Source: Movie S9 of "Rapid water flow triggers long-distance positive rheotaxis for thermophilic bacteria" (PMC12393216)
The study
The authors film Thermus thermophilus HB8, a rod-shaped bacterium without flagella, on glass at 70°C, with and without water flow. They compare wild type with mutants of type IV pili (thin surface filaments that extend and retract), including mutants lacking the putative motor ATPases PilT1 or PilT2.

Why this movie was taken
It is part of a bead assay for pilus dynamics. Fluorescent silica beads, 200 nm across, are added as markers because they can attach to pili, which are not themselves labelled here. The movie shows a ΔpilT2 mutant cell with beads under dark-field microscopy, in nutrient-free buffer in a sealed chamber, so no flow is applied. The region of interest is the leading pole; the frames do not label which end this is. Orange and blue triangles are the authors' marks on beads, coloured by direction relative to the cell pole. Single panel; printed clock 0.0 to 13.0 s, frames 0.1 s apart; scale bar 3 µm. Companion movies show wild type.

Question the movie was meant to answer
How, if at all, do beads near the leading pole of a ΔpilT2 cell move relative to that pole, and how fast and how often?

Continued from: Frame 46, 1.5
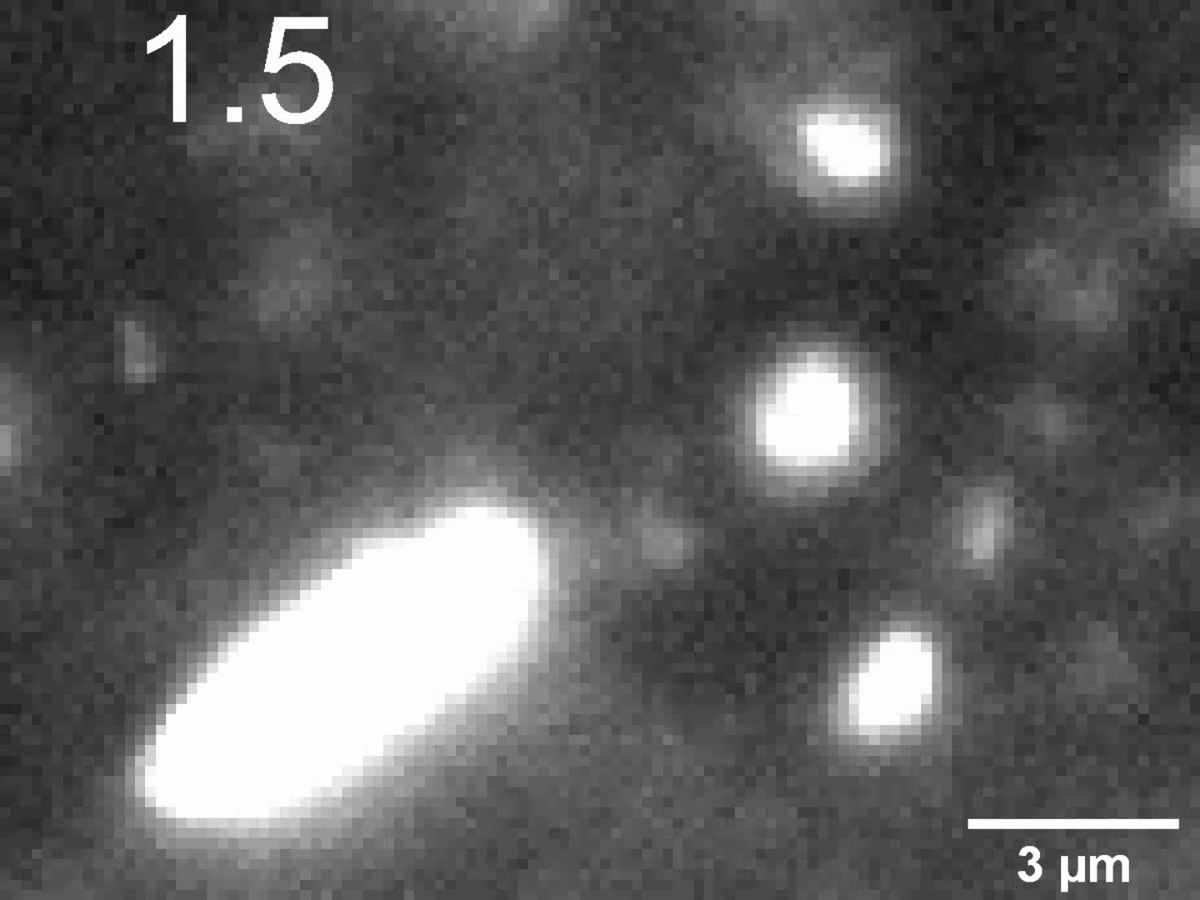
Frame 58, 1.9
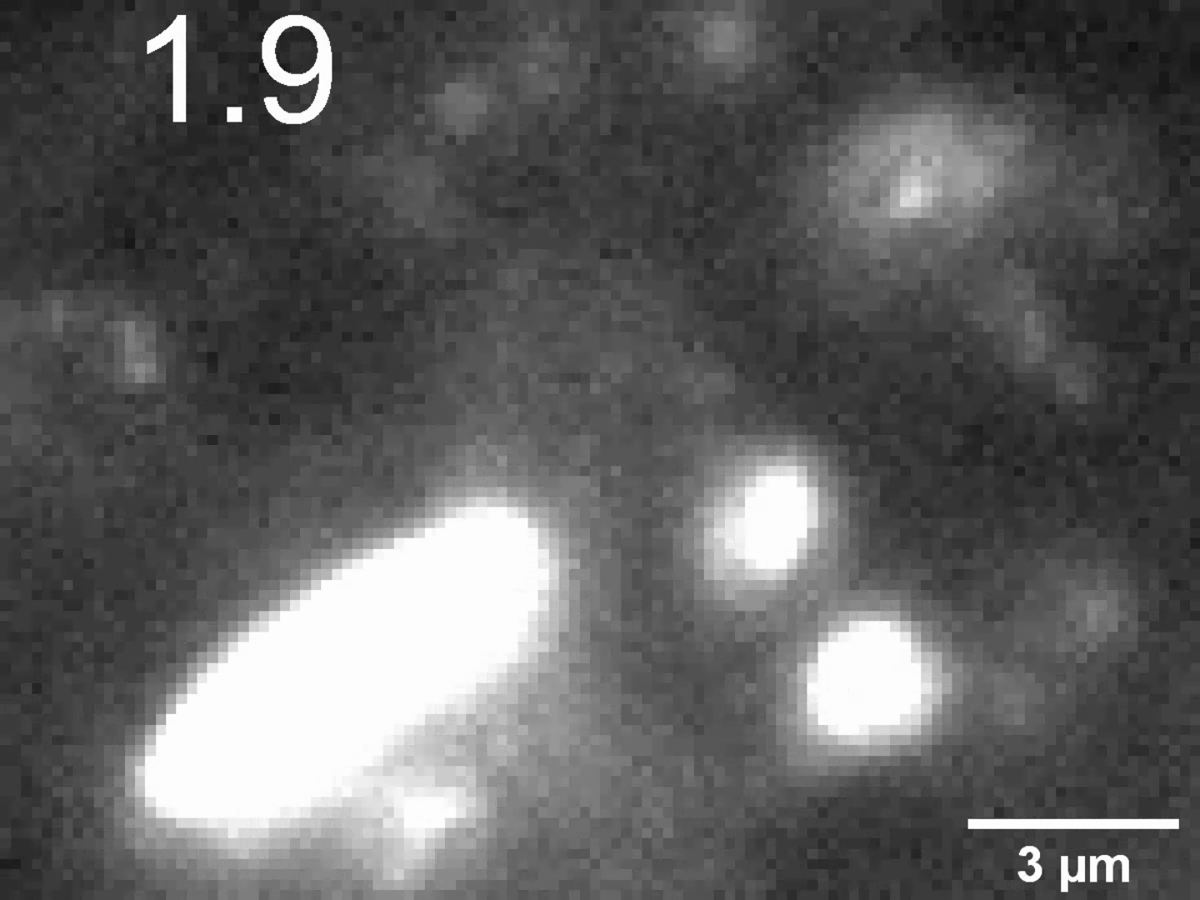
The ΔpilT2 cell draws its marked bright bead in during every step, from about 4.4 to 3.3 µm in 0.4 s. The average is roughly 2.7 µm/s, close to the 3 µm/s reported for wild-type retraction (PMC12024867), though about half of the gain comes in one step at 1.7 s. It swings sideways as well, as a bead on a pivoting pilus would. An unbroken inward run, now nearly 2 s long apart from brief pauses, favours retraction, probably by PilT1, over diffusion.

The faint bead that rushed in earlier is lost from about 1.9 µm away. A small spot appears on the shoulder of the pole at 1.7 s and is gone by 1.8 s. It could be that bead touching briefly, but its identity is unproven and it does not stay, as a firmly held bead should.

The farthest bright bead blurs as it leaves focus, fitting free diffusion in depth. Another bead arrives beside the rear half of the flank, away from the pole under study. The cell itself does not advance.

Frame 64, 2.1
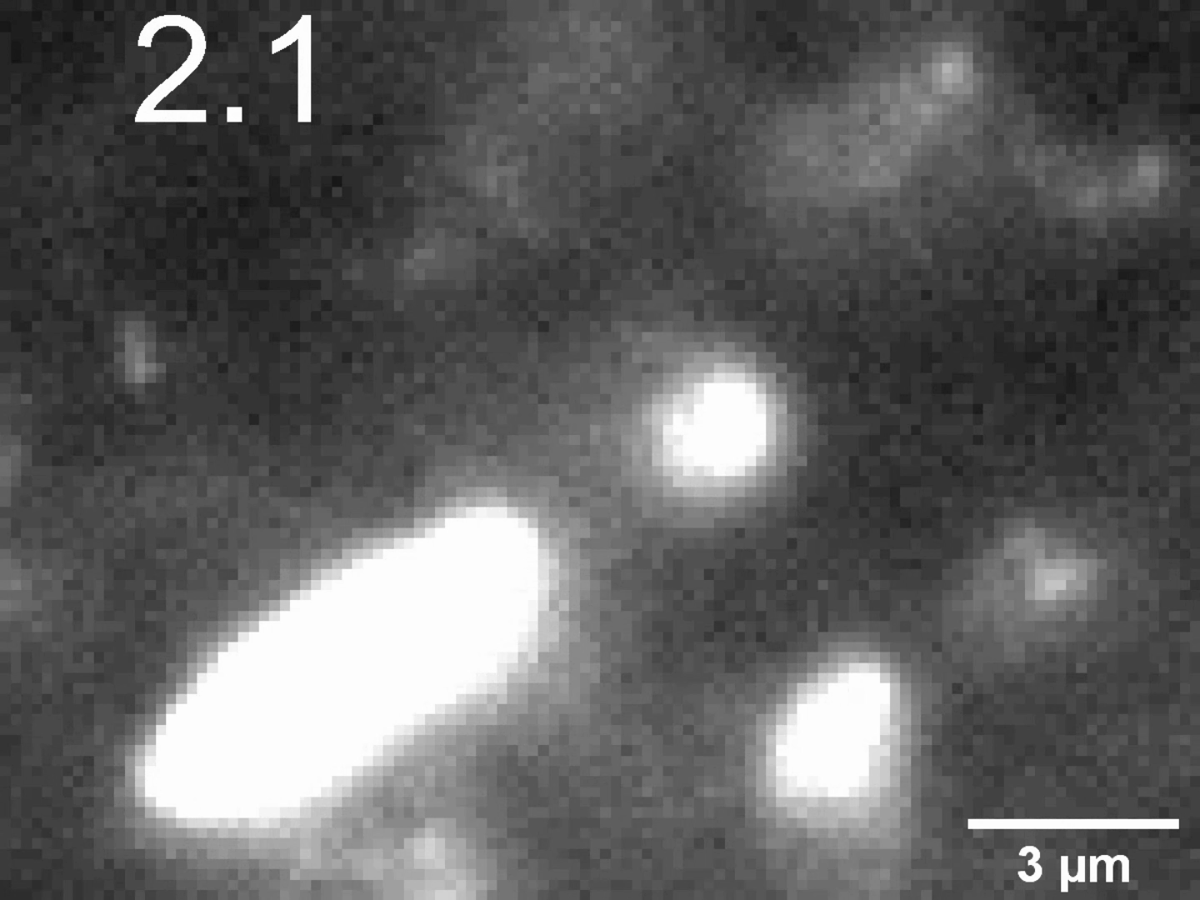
The ΔpilT2 cell's marked bead swings around the pole more than it closes on it, while holding the ground it has gained. It travels about 1.5 µm in 0.2 s and ends almost on the cell's long axis, while its distance falls only from about 3.3 to 3.1 µm. Retraction may have slowed or paused. The swing does not count against a tether, because a stiff pilus pivoting at its base lets a bead sweep an arc while keeping its distance. A free bead could do this over two steps, but it would rarely avoid stepping outward for so long. Its elongated image at 2.0 s lies along its path, so it probably moved during the exposure.

The second bright bead shifts by about a micrometre while staying near 5.2 µm from the pole. The bead beside the rear flank drifts slightly outward and dims, so that contact was probably passing rather than adhesion. No bead visibly arrives at or leaves the pole, and the cell does not advance.

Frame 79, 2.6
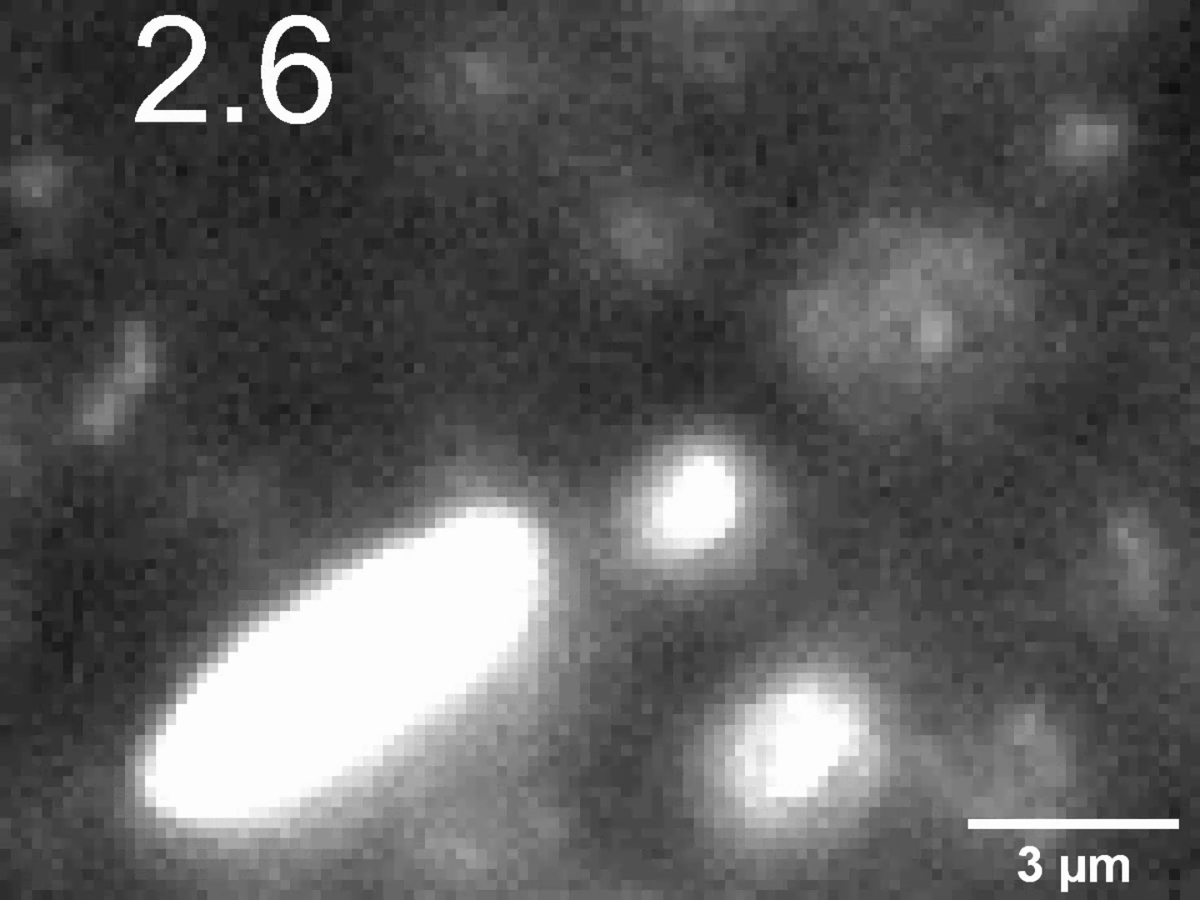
The ΔpilT2 cell brings its marked bead still closer, in bursts separated by pauses. The bead closes from about 3.1 to 2.3 µm, most of it between 2.2 and 2.4 s at roughly 3 µm/s. From 0.0 to 2.4 s it has come in about 4.4 µm, averaging 1.8 µm/s, without stepping outward by more than 0.1 µm. Over that time its sideways steps scatter about four times as widely as those toward the pole, which favours a shortening tether over a free bead. Type IV pili elsewhere pause during retraction, and a pause here would look like this.

The second bright bead also closes, from about 5.2 to 4.0 µm by 2.4 s, but then retreats to about 4.9 µm while going out of focus and back. Local fluid motion may have added to the approach briefly.

The nearest bead's recent 0.1 s steps average about 0.4 to 0.5 µm, well below the roughly 1.5 µm expected of a free 200 nm bead. It is therefore probably a clump, slowed by the glass, or tethered. No bead visibly reaches or leaves the pole, and the cell stays still.

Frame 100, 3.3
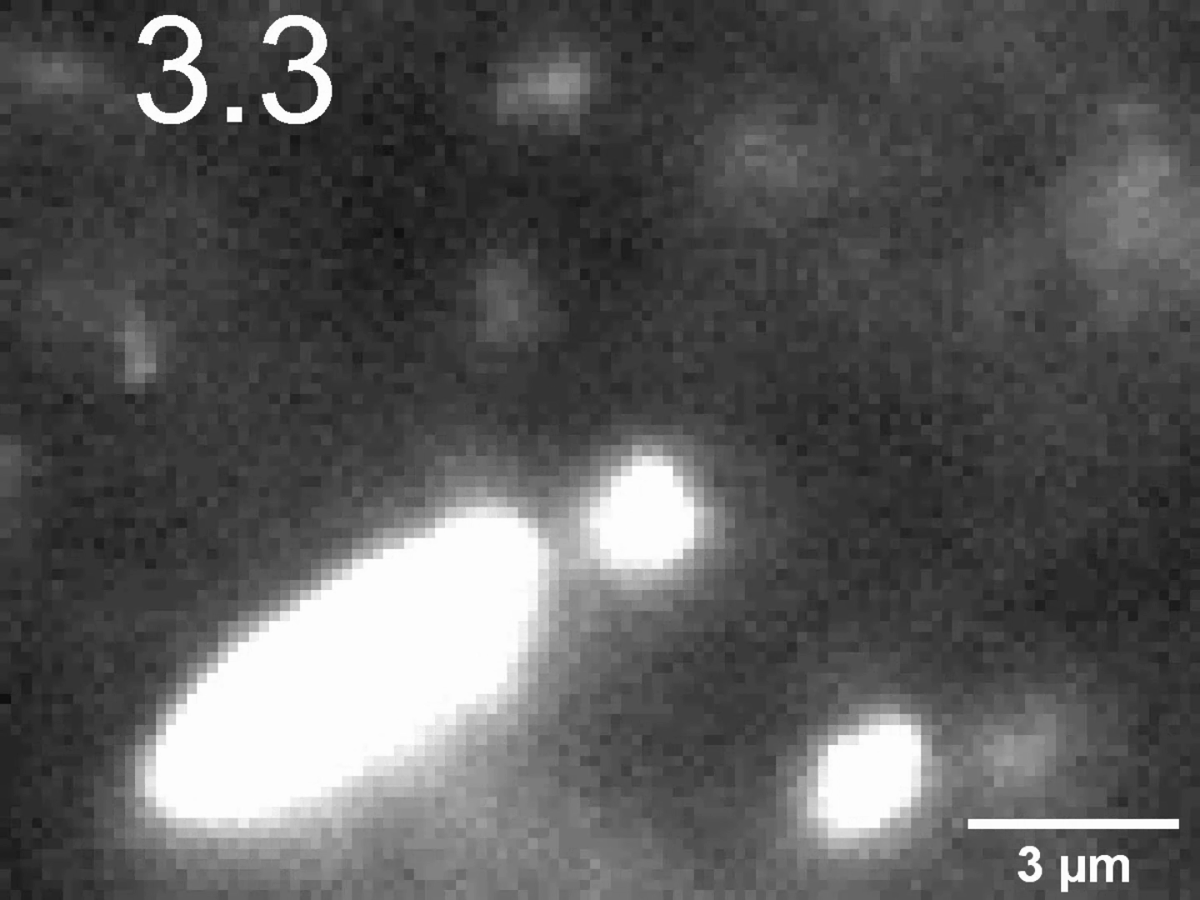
The ΔpilT2 cell's marked bead now moves in, out and back in close to the pole, its first clear retreat. It closes from about 2.3 to 1.4 µm by 2.8 s, mostly in one 0.1 s step at roughly 8 µm/s, backs off to about 2.4 µm by 3.0 s, then returns to about 1.6 µm at roughly 2.5 µm/s. The retreat, at about 5 µm/s, and the fastest inward step outrun reported pilus extension and retraction, so bead jitter on a slackening tether, or a brief release, explains them better than the motor. The return is at a plausible retraction speed and would suggest that PilT1 can still pull.

This is the bead the authors marked as it started almost 7 µm out, so the wobble interrupts a long inward trip rather than starting a new one. It has not yet stopped at the envelope.

The second bright bead recedes overall, from about 4.7 to 5.7 µm, so shared flow does not explain the net approach. A faint bead drifts by the flank behind the pole, where the outline later bulges slightly, possibly from brief contact. The cell does not advance.

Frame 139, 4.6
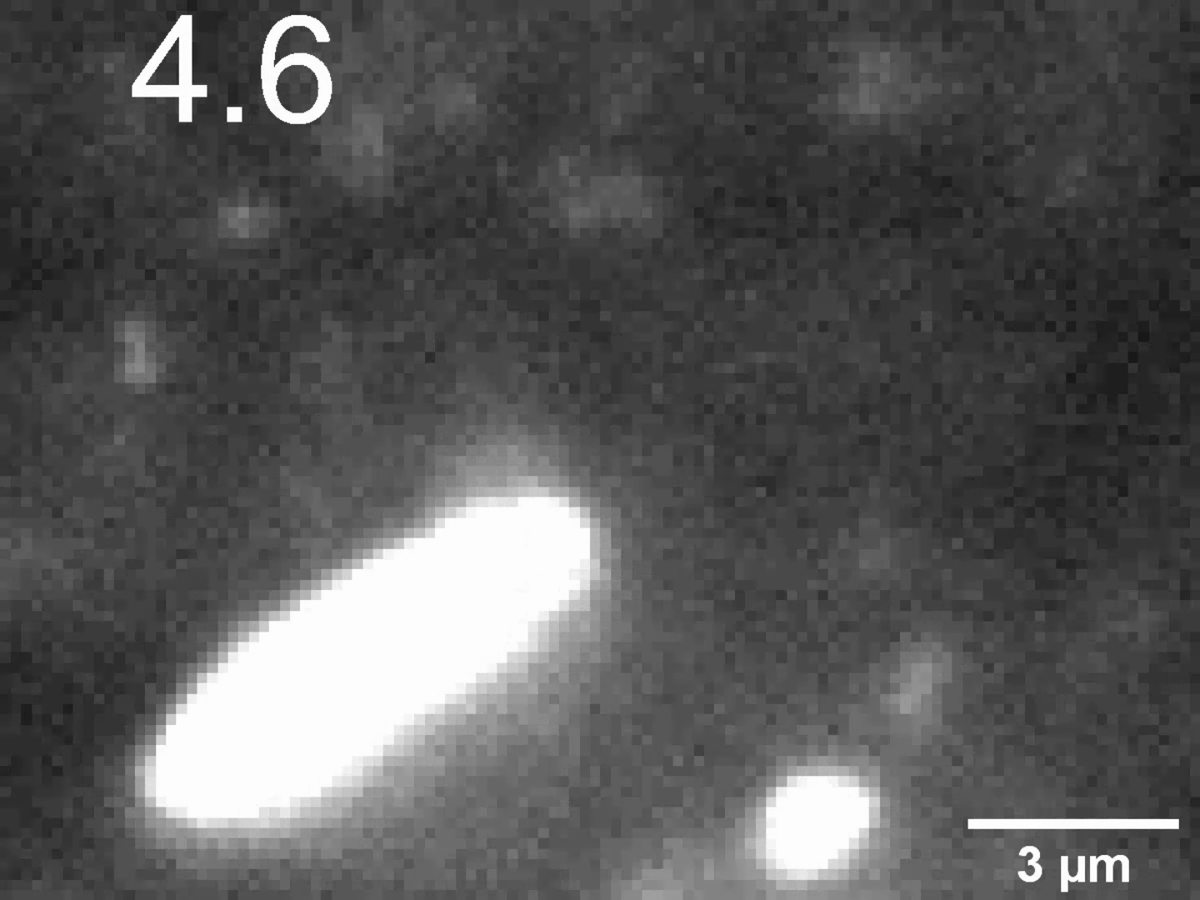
The ΔpilT2 cell completes a long inward trip without PilT2. The bright bead that the authors marked almost 7 µm away at the start touches the pole's outline by 3.7 s, sinks into it through 4.1 s, and by 4.6 s forms a smooth cap on the pole. Its outer edge moves in by about 1.5 µm in 1.3 s, roughly 1.1 µm/s, with little sideways wandering and no clear retreat. A shortening pilus, probably driven by PilT1, would deliver cargo this way. The speed is slower than the 3 µm/s reported for wild-type retraction (PMC12024867), though a bead clump adds drag and its approach over the pole is foreshortened.

The second bright bead wanders by more than a micrometre without approaching, so local drift is an unlikely cause. For the last micrometre, chance contact followed by settling against the envelope remains possible.

The rear pole stays put, so the roughly 0.7 µm of apparent lengthening is the merged bead, not growth or crawling. A small bead appears beside the flank around 3.7 s but does not stay.

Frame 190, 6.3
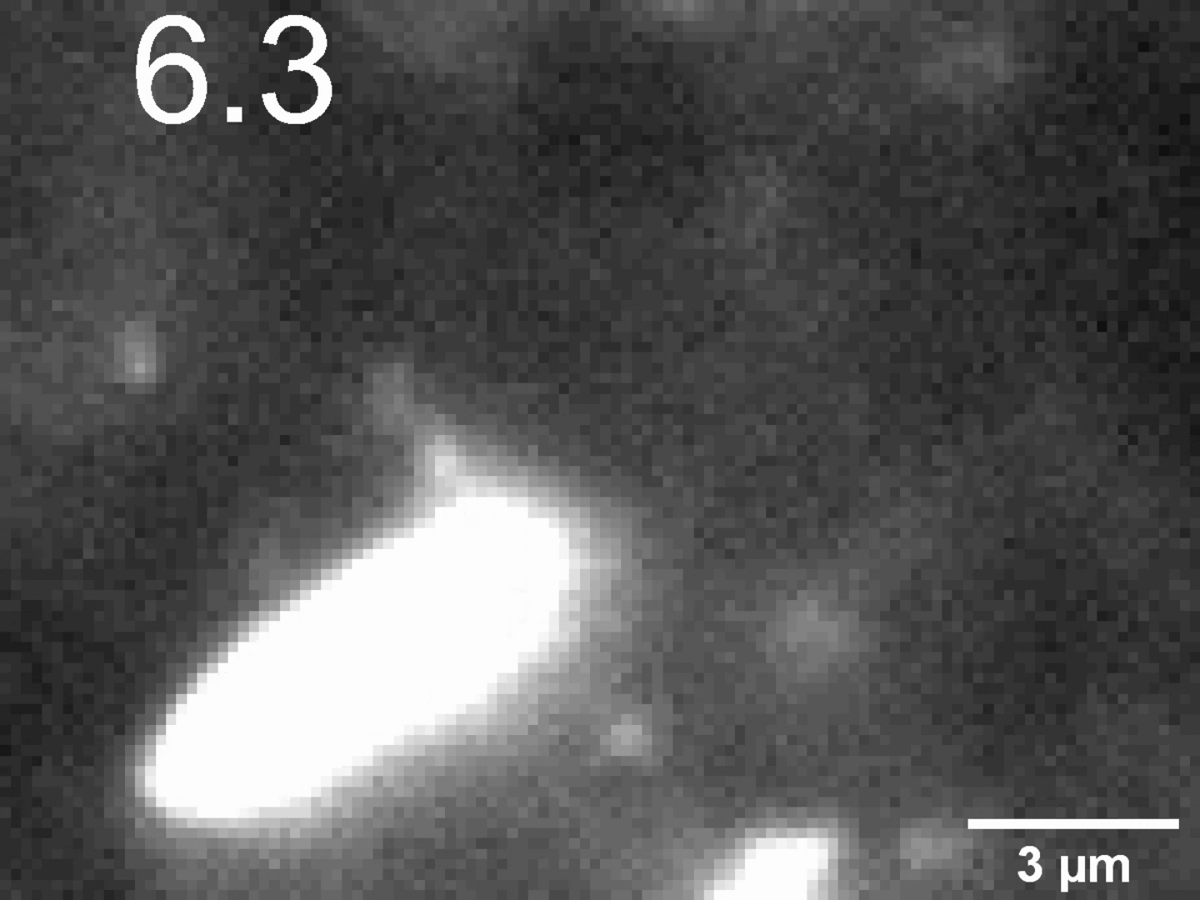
The ΔpilT2 cell keeps its bright bead close without fixing it to the pole, and draws it in again after it springs out. The bead is still merged at 4.8 s, jumps about 1.6 µm outward by 5.1 s, mostly in one 0.1 s step, then returns in every step until 5.7 s at roughly 3 µm/s. The outward jump is far faster than pilus extension, reported at 1 µm/s in wild type (PMC12024867), so release or slack explains it better. The steady return matches the reported 3 µm/s retraction, so PilT1 may be pulling, although the bead then swings round to the shoulder, leaving a broad, blunt pole through 6.3 s. A loose tether, or a free bead lingering near the surface, remains possible.

From 6.0 s a faint streak or pair of spots points outward from the flank just behind the pole. It is a single compact spot about 1 µm off at 6.2 s and a streak again at 6.3 s, so it may be one bead moving on a short tether rather than two on one pilus. The second bright bead stays about 5 µm away, and the rear pole does not move, so the cell has not crawled.

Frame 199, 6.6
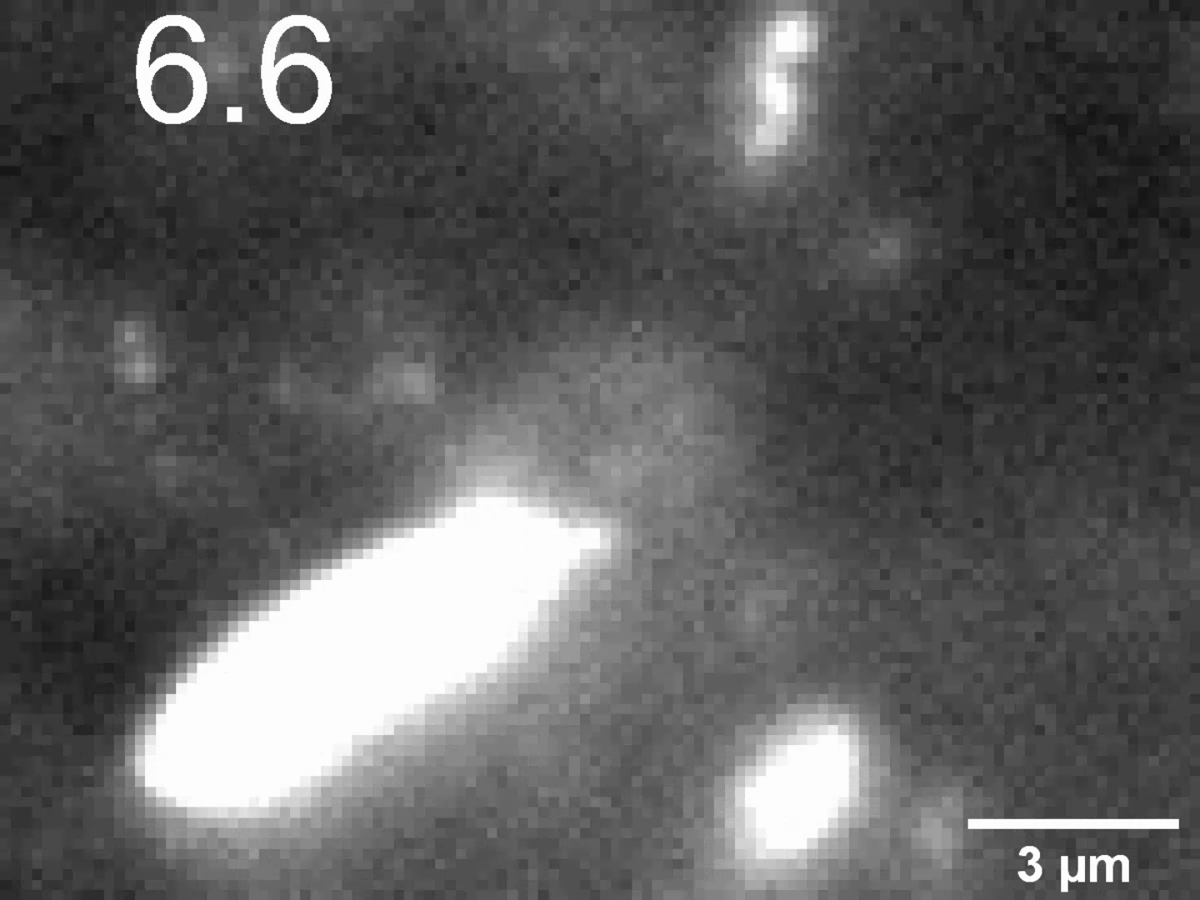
The ΔpilT2 cell's bright bead lifts out of focus beside its pole, so that visit does not end in firm capture at the envelope. The blunt pole narrows by 6.4 s, and a broad, diffuse glow appears just ahead of it and persists through 6.6 s. A bead rising off the glass while staying within a micrometre or two of the pole would look like this. It favours loose or transient contact, or a pilus that now holds it at a height, over a pilus pressing it to the envelope.

A smaller bead then probably shows at the tip: a faint projection at 6.5 s becomes a sharp spike about 0.6 µm long by 6.6 s. Pilus extension could push a bead out from the pole, but a bead arriving from another depth, or one uncovered as the larger one lifted, would look the same.

The flank streak gives way to one main spot about 1.5 µm away. The second bright bead closes from about 5.8 to 5 µm, within thermal range. The cell's rear end begins to slip sideways, by about 0.1 µm, so the body is not rigidly fixed.

